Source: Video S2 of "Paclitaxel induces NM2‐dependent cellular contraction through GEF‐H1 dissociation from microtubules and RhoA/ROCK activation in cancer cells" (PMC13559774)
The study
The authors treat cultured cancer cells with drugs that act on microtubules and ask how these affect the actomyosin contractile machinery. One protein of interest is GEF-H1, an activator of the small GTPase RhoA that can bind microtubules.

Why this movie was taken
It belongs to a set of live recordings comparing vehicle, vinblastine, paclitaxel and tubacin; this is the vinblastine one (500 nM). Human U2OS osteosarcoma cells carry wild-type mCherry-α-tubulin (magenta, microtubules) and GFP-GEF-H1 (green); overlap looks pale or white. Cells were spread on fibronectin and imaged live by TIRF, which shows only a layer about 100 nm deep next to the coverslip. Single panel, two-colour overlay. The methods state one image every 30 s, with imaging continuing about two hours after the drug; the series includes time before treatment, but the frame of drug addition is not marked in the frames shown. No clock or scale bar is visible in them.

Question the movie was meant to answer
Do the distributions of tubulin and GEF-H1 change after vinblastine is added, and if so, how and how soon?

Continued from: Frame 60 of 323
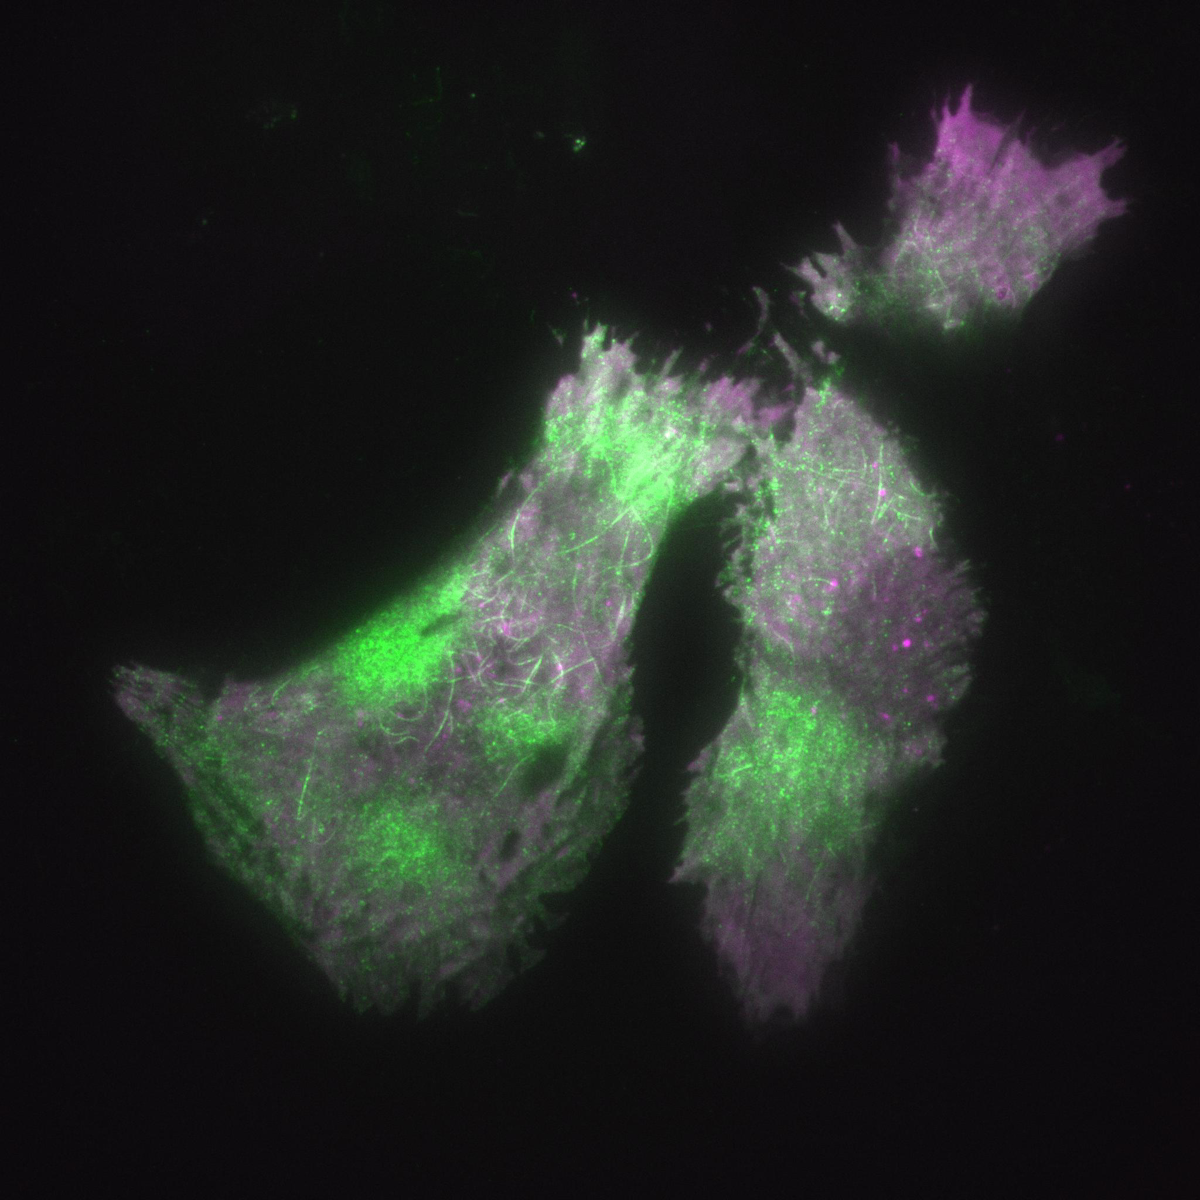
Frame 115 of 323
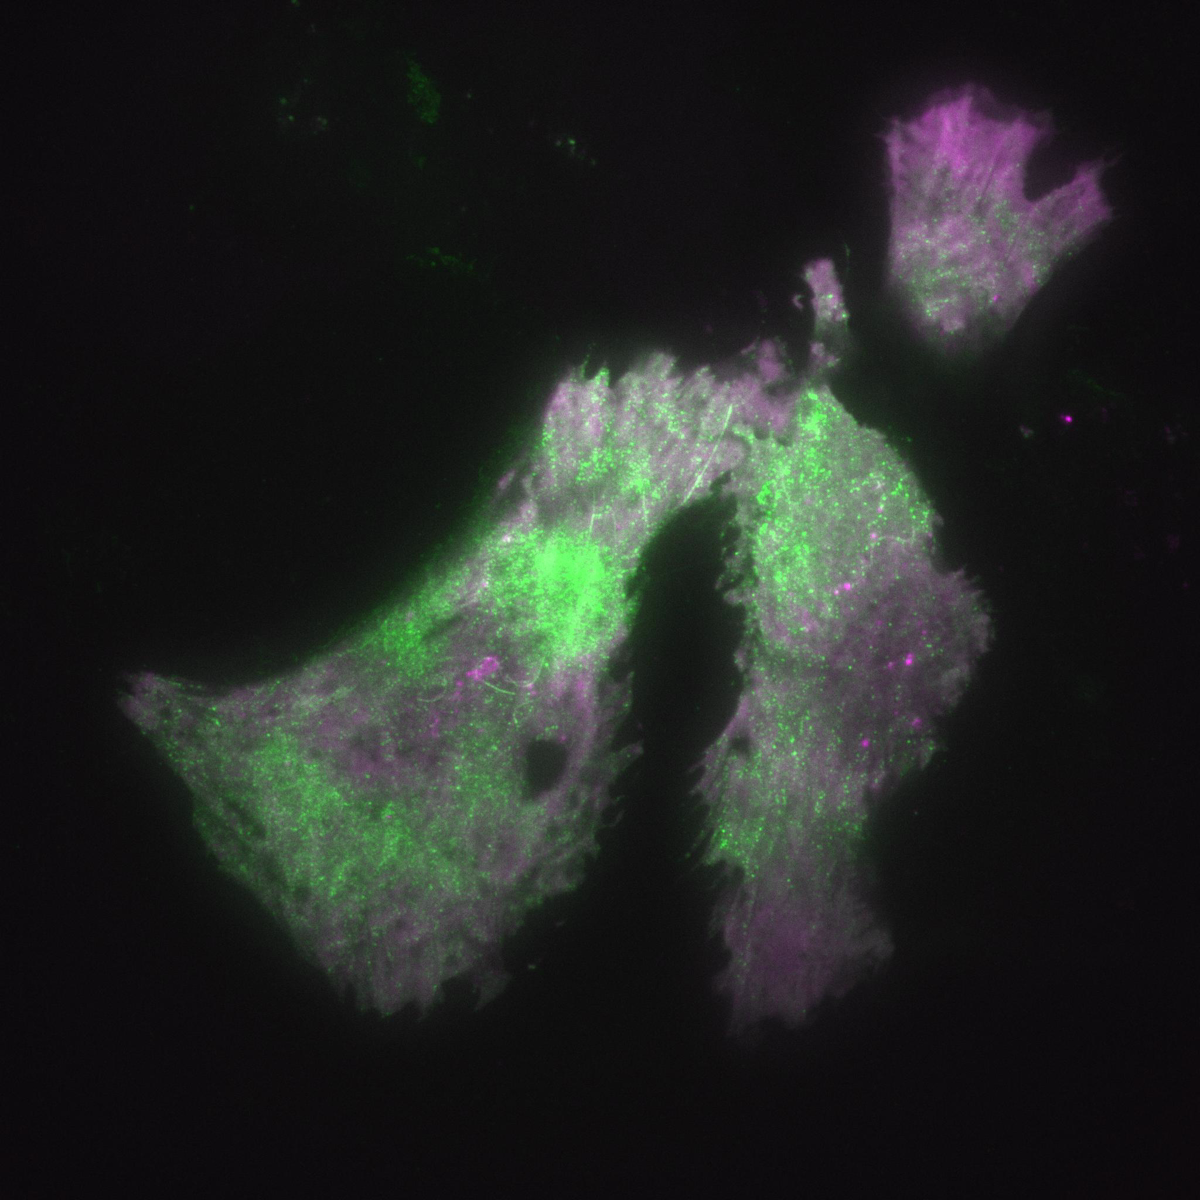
Vinblastine has now removed almost all the remaining polymer near the basal membrane, while GEF-H1 keeps pulsing, so the released pool has not settled into one steady distribution about 57 min into the series. The left cell's tangle of curled filaments has shrunk to a few short ones that still carry GEF-H1. A larger tubulin clump lies beside them; it shows little GEF-H1, suggesting that GEF-H1 recognises intact polymer rather than aggregated tubulin.

In the left cell's upper part, GEF-H1 patches now return in roughly 1.5-2 min, faster than the earlier 2.5-3 min. They brighten at the waist and then shift toward the end of the lobe, the reverse of the earlier sweep, so no fixed pacemaker site sets their direction; 30 s sampling is coarse for this rhythm. The central cell's upper part also pulses, about every 1.5 min, leaving numerous GEF-H1 puncta between peaks. Such recurrence fits repeated RhoA activation and delayed inhibition.

The upper right cell has withdrawn from its neighbour, and its edge curves inward between anchored points, as expected under contractile tension. The other outlines change little, so adhesions probably resist further collapse.

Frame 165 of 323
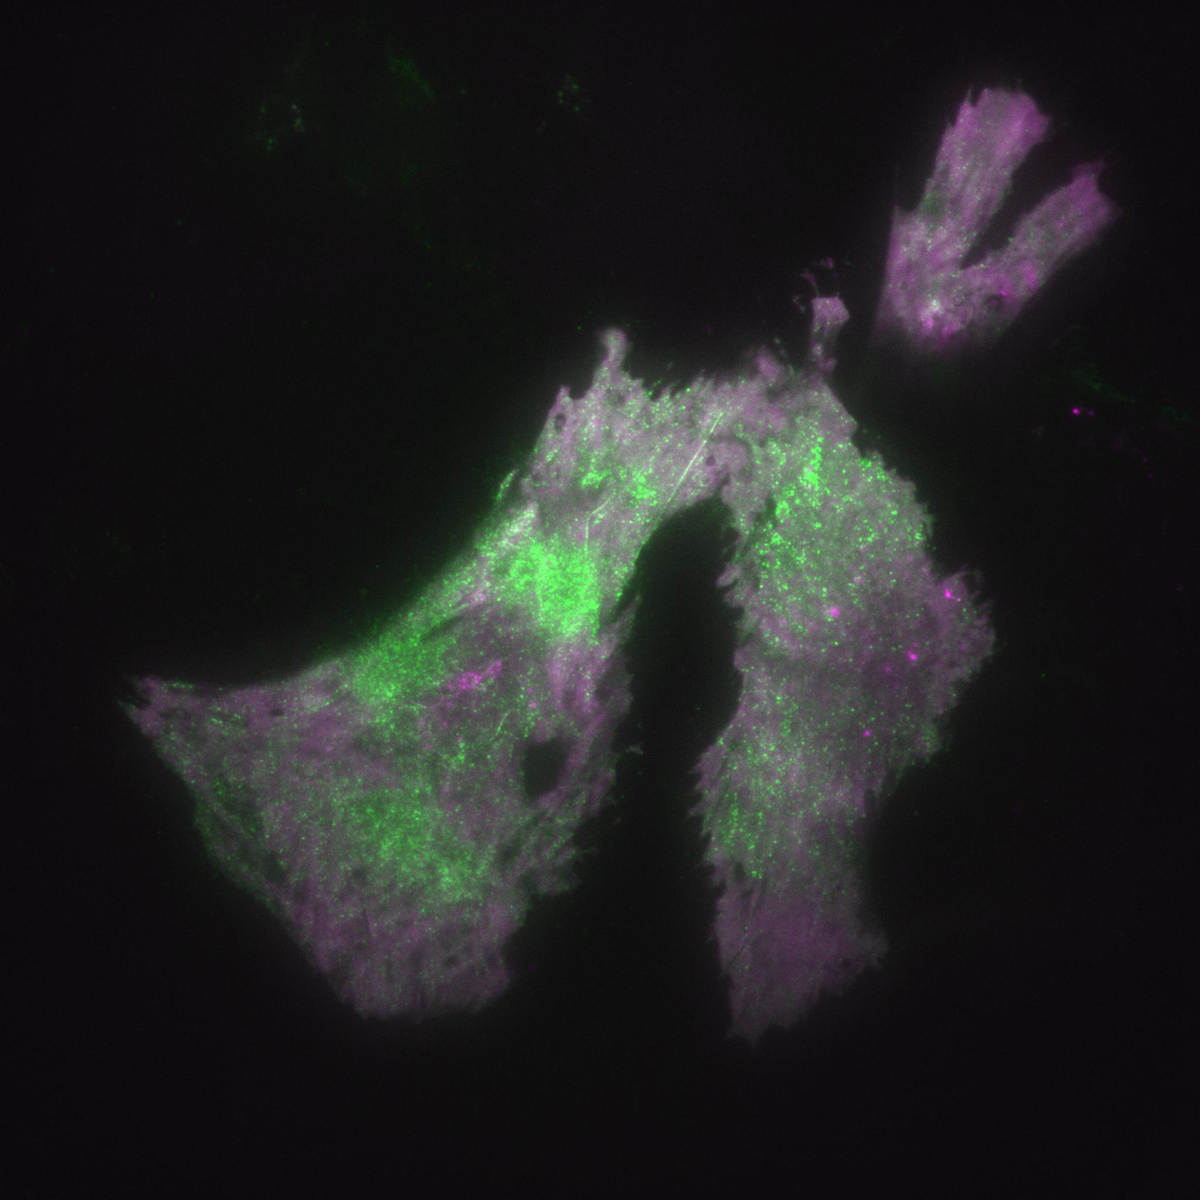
Released GEF-H1 is still pulsing at about 82 min, so the loss of microtubules has put the cortex into a sustained excitable state rather than triggering a single burst. In the left cell's upper lobe, the broad patch returns about every 1.5 min. This time it appears in the lobe first and then at the waist and beside the hole, so the order has switched again, although samples 30 s apart leave the direction of travel less certain at this pace. The central cell's upper part peaks about 30 s before its lower part, which argues against a focus artefact and for locally timed RhoA activation and delayed inhibition.

A few straight filaments in that lobe survive and still bind GEF-H1; they may be a stabilised subset. The central cell's upper puncta are now coarser and partly aligned, and they persist between pulses, so they probably represent a more stable pool, perhaps membrane-associated clusters.

The upper right cell's notch has deepened into a cleft between two anchored arms, consistent with continued contraction against adhesions. Its GEF-H1 pulses are not obvious, so pulsing and retraction need not go together. The larger cells mostly hold their outlines.

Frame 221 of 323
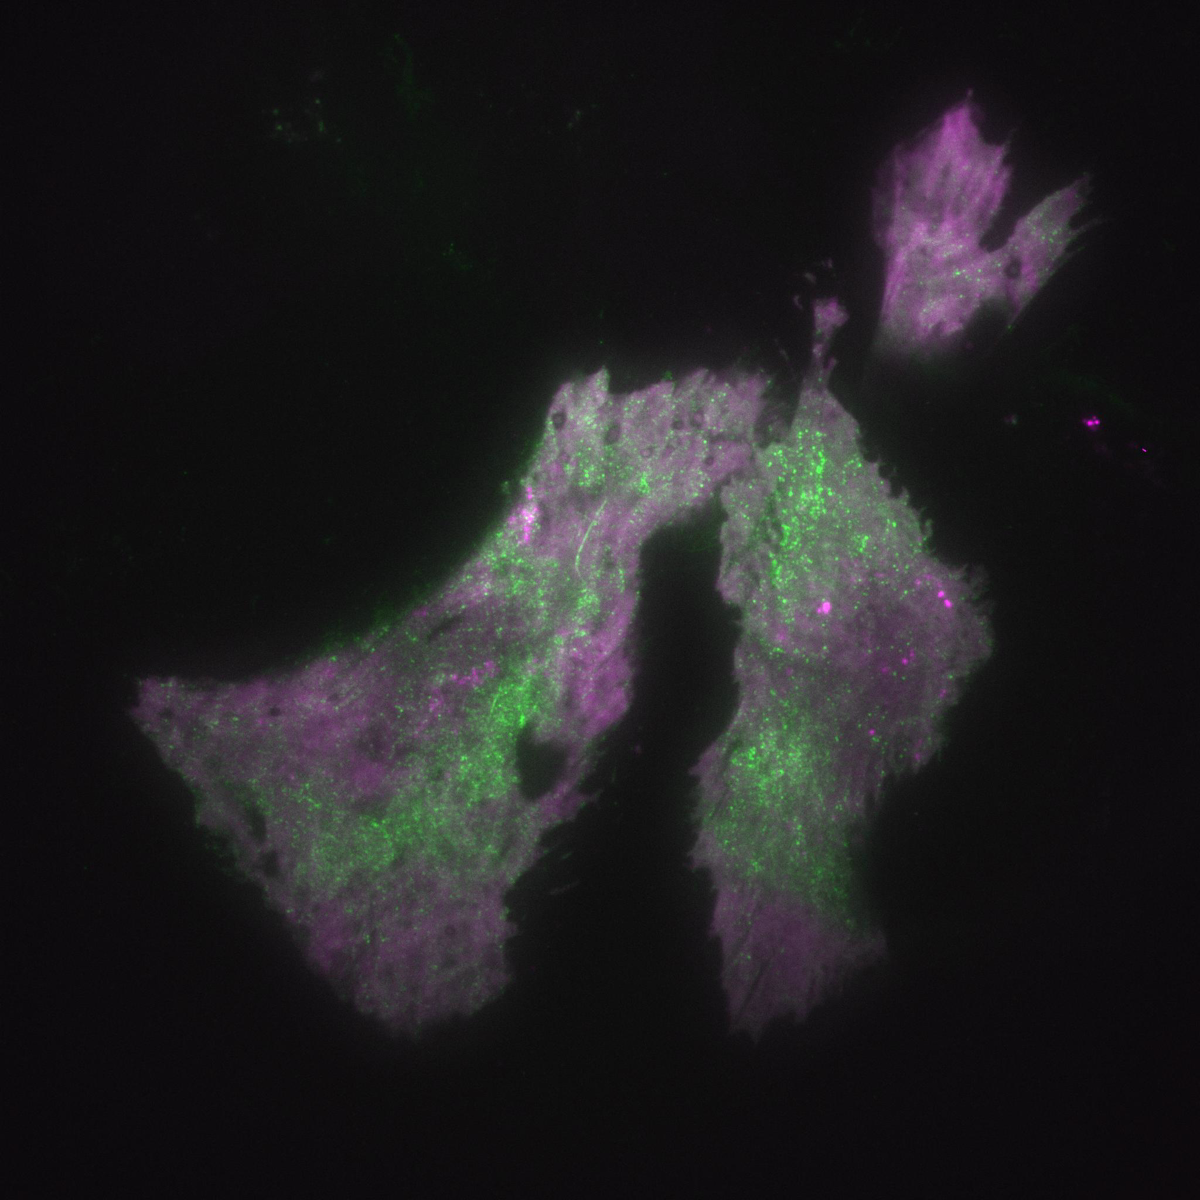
About 110 min in, released GEF-H1 is still pulsing, now as several local oscillators within each cell, and the two larger cells have drifted apart in tempo. In the left cell, patches in the upper lobe and beside the hole peak in alternate samples. That period of about 1 min sits at the sampling limit, but it was reached by gradual shortening from 1.5 min, so a real quickening is likely. In the central cell, the upper region now returns only about every 2 min and less strongly; it peaks sometimes together with the lower region and sometimes alone, so the two are not locked. Locally timed RhoA activation with delayed inhibition would explain this.

Scaffold loss continues: the upper lobe's long straight filament is no longer visible, leaving a shorter, bent one that still binds GEF-H1. The central cell's coarse, aligned puncta persist between pulses.

The left cell's upper spike has withdrawn, and it is separating from the central cell, consistent with sustained tension. In the upper right cell, the arms have shortened to spiky tips while the other side has broadened. Its cleft is therefore now shallower, suggesting local adhesion loss alongside some respreading, not steady collapse.

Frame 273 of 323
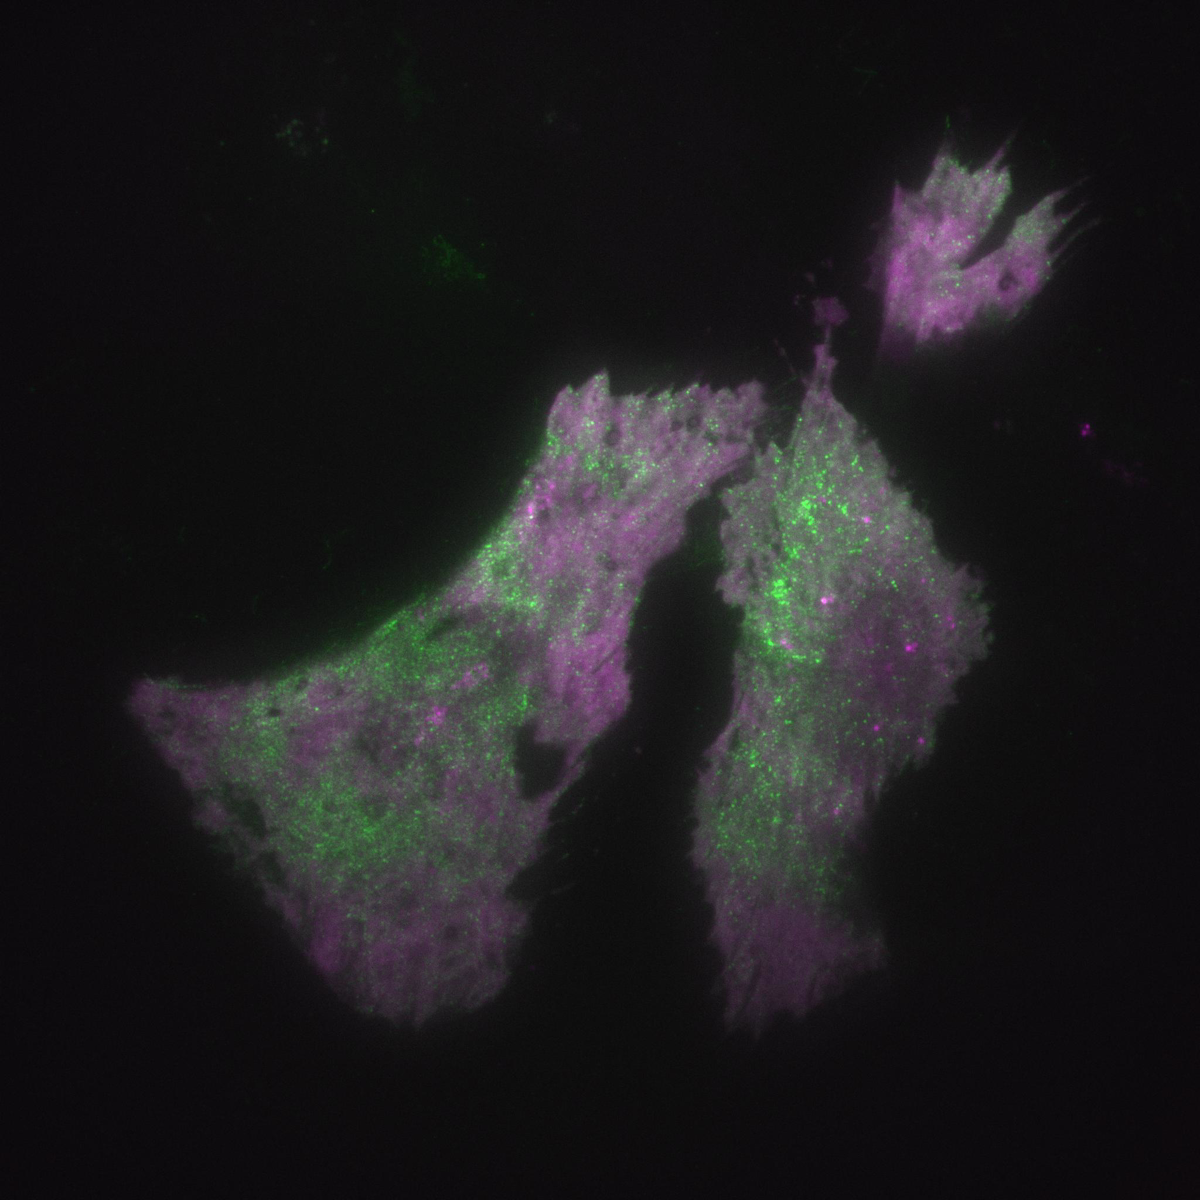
At about 136 min, released GEF-H1 still pulses, so the excitable state has outlasted nearly all visible microtubules: the left cell's last obvious bent, GEF-H1-decorated filament is no longer visible. Losing it without losing the pulses suggests that the rhythm does not need binding to residual polymer. The left cell's main body now peaks in alternation with its waist and upper lobe, while the central cell's lower region cycles more slowly, about every 2.5 min. Separate local cycles of RhoA activation and delayed inhibition remain the probable cause; the left cell's apparent 1 min period is at the sampling limit, so its true value could be shorter.

The central cell's persistent GEF-H1 puncta now extend farther along the side facing the left cell, probably as a more stable pool, while compact tubulin aggregates remain largely separate from them.

The upper right cell has shortened further, losing about a sixth of its area and leaving thin retraction fibres at its tips and a narrow cleft. Its respreading was therefore transient. The larger cells mostly hold their outlines, so adhesion probably still balances contractile tension there.

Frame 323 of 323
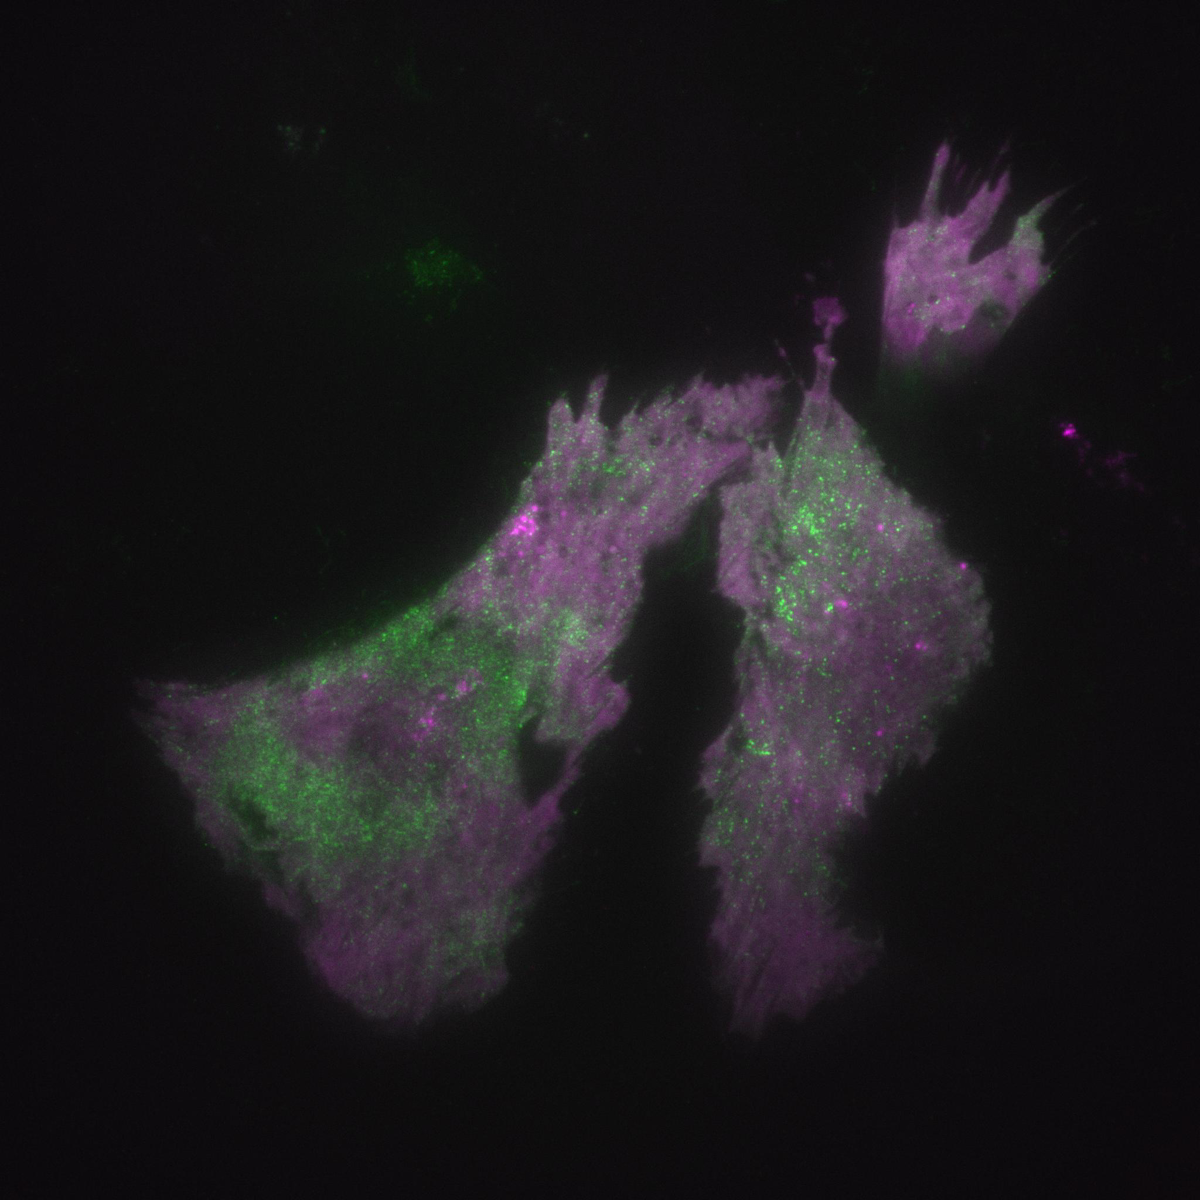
At about 161 min, GEF-H1 still pulses as separate local oscillators within each cell, so microtubule loss has left a lasting excitable cortex. The left cell's main body peaks in alternate samples with its upper lobe, an apparent 1 min period still at the sampling limit. In the central cell, GEF-H1 rises in the lower region, then in the middle, and about 1 min after its start in the upper region, while tubulin stays steady. A similar lower-to-upper rise about 4 min before makes a travelling wave more likely than independent, staggered RhoA cycles.

The central cell's upper puncta persist between pulses but no longer form such a continuous band, so the extension I described was not steady growth. In the left cell's upper lobe, the tubulin aggregate has become brighter and more compact, not larger, and still recruits little GEF-H1; drug-bound tubulin probably condenses there.

The upper right cell's arms have narrowed to spikes, and the left cell's upper edge has withdrawn between retained points, consistent with tension pulling against adhesions. The upper right cell shows little GEF-H1 now, so its retraction still lacks an obvious pulse.

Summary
Before treatment, these U2OS cells keep much of their GEF-H1 on microtubules that turn over continuously. The movie's own label marks vinblastine at frame 30 (about 14.5 min). Filaments and edges jump at the next frame, so recording probably paused there. In most regions, filament coverage near the basal membrane then halves in about 2 min and falls to a quarter to a third by 5 min; filaments curl, and by frame 60 only a few remain. GEF-H1 patches start in the left cell's body about 1 min after the mark, and in its arm by 5-7 min.

The pulses persist to about 161 min, long after nearly all visible filaments have gone, but weaken over much of the left cell's arm and in the central cell. In nocodazole-treated U2OS cells, GEF-H1 freed from microtubules drives Rho pulses through fast amplification and delayed myosin inhibition (PMC7710677). That probably happens here, though RhoA and myosin are unlabelled. Edges retract unevenly, leaving spikes and fibres, as expected if tension pulls against adhesions. The arm partly re-extends after the first withdrawal and again briefly around frames 162-185, so retraction is not a steady collapse.

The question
Yes, both distributions change, within minutes. Tubulin goes from filaments to mostly diffuse signal with a few curled remnants (frame 60), then diffuse signal plus aggregates (frames 221 and 323). GEF-H1 goes from filament lines to pulsing cortical patches and persistent puncta, while surviving remnants still bind it. Patches begin while filaments are still being lost, so partial release seems enough. The likely pause makes these delays minima. In the vehicle movie of the same set, the cell keeps its microtubules and decoration and shows no comparable pulses, which supports a drug effect, though one cell per condition is a thin comparison.

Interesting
1. Rhythms diverge between neighbours. In the left cell's arm, pulses come about every 3 min at first, every 1.7 min by frame 129 and about every 1 min by frame 260, the sampling limit. In the central cell's upper part they slow from about 1.5 to 2-2.5 min. Feedback strength or the free GEF-H1 level may differ; excess GEF-H1 also damps pulses in other work (PMC7710677), and bleaching may contribute to weakening. I am confident of the early quickening and the central slowing. Image RhoA and myosin sensors every 5 s.

2. Waves reverse. Early patches sweep from the arm's tip to its waist in about 1 min; by frames 105-150 the waist leads, and by frames 150-176 the tip leads again. No fixed pacemaker would explain this. Confidence is high early, moderate later. Whether retraction precedes the first pulses is unresolved, because the arm withdrew across the likely pause; use perfusion without interrupting recording, with ROCK inhibition.

3. Microtubules differ in GEF-H1 binding. The left cell's radial array carries little before treatment (frames 1 and 4). In other work, GEF-H1 binds poorly to expanded microtubule lattices, and taxane-induced release does not depend on tubulin modifications (PMC13751295), so lattice state is one candidate cause. The contrast is clear, its cause a guess. Stain for stable, expanded microtubules as well as acetylation, and check endogenous GEF-H1.

